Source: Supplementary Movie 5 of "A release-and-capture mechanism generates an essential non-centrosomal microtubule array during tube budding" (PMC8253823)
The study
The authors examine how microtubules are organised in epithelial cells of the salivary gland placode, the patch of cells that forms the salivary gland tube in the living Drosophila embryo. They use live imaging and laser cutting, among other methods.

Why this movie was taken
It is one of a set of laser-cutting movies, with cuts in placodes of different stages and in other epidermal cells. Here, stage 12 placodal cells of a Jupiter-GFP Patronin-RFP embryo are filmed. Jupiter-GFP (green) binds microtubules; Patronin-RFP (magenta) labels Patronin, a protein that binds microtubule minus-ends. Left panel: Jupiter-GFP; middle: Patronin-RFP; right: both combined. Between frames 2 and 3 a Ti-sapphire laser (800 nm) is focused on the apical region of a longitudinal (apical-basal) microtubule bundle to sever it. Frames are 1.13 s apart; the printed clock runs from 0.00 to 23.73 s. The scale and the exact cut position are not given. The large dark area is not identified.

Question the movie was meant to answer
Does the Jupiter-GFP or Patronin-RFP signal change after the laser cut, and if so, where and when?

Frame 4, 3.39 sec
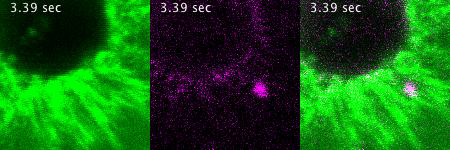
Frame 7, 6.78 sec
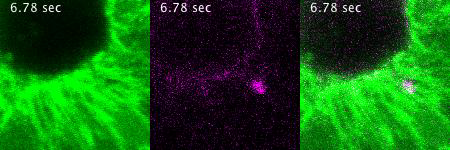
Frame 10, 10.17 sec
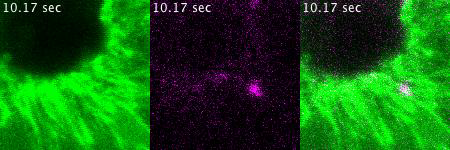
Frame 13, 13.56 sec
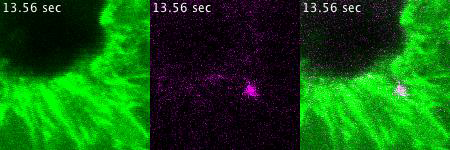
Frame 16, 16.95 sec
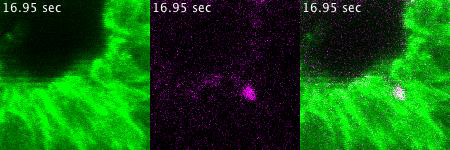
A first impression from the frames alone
Immediate green loss and red gain at one place: Patronin capture or photoconversion of GFP. Frames: in the first post-cut frame a rounded patch of Jupiter-GFP dims, a compact red-channel spot fills the same place, and Jupiter-GFP shows no bright spot. Inference: a broadband autofluorescent scar should also brighten green unless bleaching hides it, so selectivity for the red channel somewhat favours Patronin on new minus-ends. A less considered alternative is green-to-red conversion of GFP by the intense pulsed laser (GFPs are known to form red species under some conditions). It would be immediate and look microtubule-dependent, because Jupiter-GFP is concentrated on bundles, so a cut in a microtubule-free area would not exclude it. The spot outlasting the Jupiter-GFP deficit argues against freely exchanging converted Jupiter, unless it is immobilised.

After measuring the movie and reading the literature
Red spot at laser cut: Patronin or damage?
In all three movies of laser cuts through microtubules in fly embryo cells, a red spot appears at once where green microtubule label is lost; the paper reads it as the protein Patronin arriving, but without a control lacking red Patronin, a fluorescent mark made by the laser itself cannot be ruled out.

The test that would name the red material, the same cut in embryos lacking Patronin-RFP or lacking GFP, is absent from the files and from the passages I read. What follows is what can be seen, then what is inferred.

Seen: when the laser hits a microtubule bundle in the stage 12 placode, the next frame shows Jupiter-GFP down by about a third (224 to 143) and a compact red spot up from background (16 to 217). They overlap, centroids about 1.4 px apart, and green has no bright focus. The first reader's observation is confirmed. The pairing occurs in 3 of 3 microtubule cuts; red gain is absent in the 1 control movie.

The paper says the red is Patronin-RFP on new minus ends, and plots it. The 22 negative controls support that. So do fading of the spot in 2 of 3 cuts, its travel with the spindle pole and the slight rise of the spindle mean. Against it, in the main movie, the spot is at full strength at once with no rise in its unsaturated flank, it sits where red was at background, nothing around it dims, and it keeps 82-91% while the native Patronin band fades to 52%. That last comparison is possible in one movie only. Sub-second binding, out-of-plane supply and exchange could rescue capture.

The reader's photoconversion idea is possible but less favoured: GFP reddening is known in Drosophila with 405 nm light, yet most of the green deficit recovers in one frame while red barely changes. A residual deficit lingers for about ten frames, so immobilised converted GFP remains open. A plain laser mark is simpler: femtosecond cuts in worms leave a round autofluorescent spot. The objection that a scar should also brighten green is weak, because bleaching of a bright label hides a modest gain; this is inference.

The control does not decide. It hit a dim, microtubule-free region, so it lacked both minus ends and dense label, and dose delivery is only hinted at by a dip to 0.83 within the 0.77-1.03 spread of other cells.

Verdict: cannot tell. Laser-made product about 45%, Patronin capture about 40%, immobilised converted GFP about 12%. The spot is in the source paper; what remains is a control gap of a known kind (compare Hoechst conversion mistaken for recruitment). Single-label cuts would settle it.

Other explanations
1) Patronin-RFP capture on new minus ends, the paper's reading, about 40%. FOR: known minus-end binder; negative control; fading in 2 of 3 cuts; poleward travel in Movie 6; rising spindle mean; CAMSAP1 is recruited to ablated k-fibre minus ends and travels poleward in mammalian cells (PMC5706958). AGAINST: no visible accumulation phase at 1.13 s sampling; no local dip in red; slower fading than the Patronin band in the main movie. Binding faster than one frame, supply from other planes and exchange would each answer these. 
2) GFP-to-red conversion of Jupiter-GFP, about 12%. FOR: immediate; coincides with green loss in 3 of 3; GFP reddening by 405 nm shown in Drosophila on an LSM 710 (PMC4493561). AGAINST: red does not follow pre-cut green pixel by pixel once the radial profile is removed (r = -0.08, 0.09, -0.13; weak test because of blur and saturation). In the main movie green deficit falls 0.24 -> 0.08 in one frame while red stays 177 -> 172, which argues against freely exchanging converted Jupiter. Counter-evidence: the deficit then lingers at 0.07-0.16 for about ten frames, so a slow pool exists and an immobilised converted pool is not excluded. In Movie 6 the deficit grows again to 0.20, so the kinetic test is not usable there. I found no evidence in the papers read for conversion by a single 800 nm femtosecond exposure. 
3) Other (TagRFP photoactivation in place, mixtures not counted above), about 3%; Movie 4 had a slight red excess at the site in frame 2 (96 against ring 62, but 62 against 64 in frame 1). 
4) Green bleed-through: rejected, green falls as red rises. 
5) Compression or display artefact: rejected, seen in 3 of 3 cut movies and in Fig. 7j,k and S5l.

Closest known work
NEAREST OPENED: PMC8253823 (source): same spot and data, read as Patronin capture. What is left as new is only a caveat about that reading plus the fading comparison in one movie. 
PMC3590135 (opened): femtosecond axotomy in worms leaves a circular autofluorescent pattern at the cut, seen in 33 of 44 damaged cases and called a widely accepted damage metric. Same: local signal made by the cut. Differs: worm, laser settings, no claim about red recruitment. 
PMC6392149 (opened): apparent recruitment to laser lesions was photoconversion of Hoechst. Same inferential trap; different fluorophore, colour and laser. 
PMC4493561 (opened): GFP green-to-red conversion in Drosophila and other cells by 405 nm; in plant cytosol the red form diffuses away. Different wavelength and mobility. 
PMC7405548 (opened): EGFP reddening in vitro with additives and blue light. 
PMC7221974 (opened): UV oxidation products fluoresce across the visible range; cites 760 nm femtosecond photoproducts in red cells. 
PMC5706958 (opened): CAMSAP1 and NuMA recruitment at ablated minus ends; supports the capture rival. 
PMC8775990 (abstract only): red proteins bleach fast under 750-800 nm multiphoton excitation. 
PMC6469034 (abstract only): Patronin in fly mitosis.

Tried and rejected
Red-green pixel correlation as a photoconversion test: uninformative because of blur and saturation. Displacement of red to one edge of the gap as a capture test: offsets 1.4, 2.5 and 1.7 px, registration unknown and Movie 6 green loss contaminated by spindle change; undecided. Red depletion around the spot: none seen, but single-plane and near noise. Delivery of the control dose: the arrowed cell dimmed to 0.83 in frame 3 and recovered, but other interiors span 0.77-1.03; suggested, not proved. Movement relative to the spindle pole: pole leaves the field after about frame 12. Movie 6 decay is on a thresholded display and not linear. Fading as a general argument against Patronin: withdrawn, it holds in the one movie with a measurable band, while red fades in the other two. Searches for 800 nm GFP reddening and for mistaken recruitment after Drosophila cuts gave no direct match.

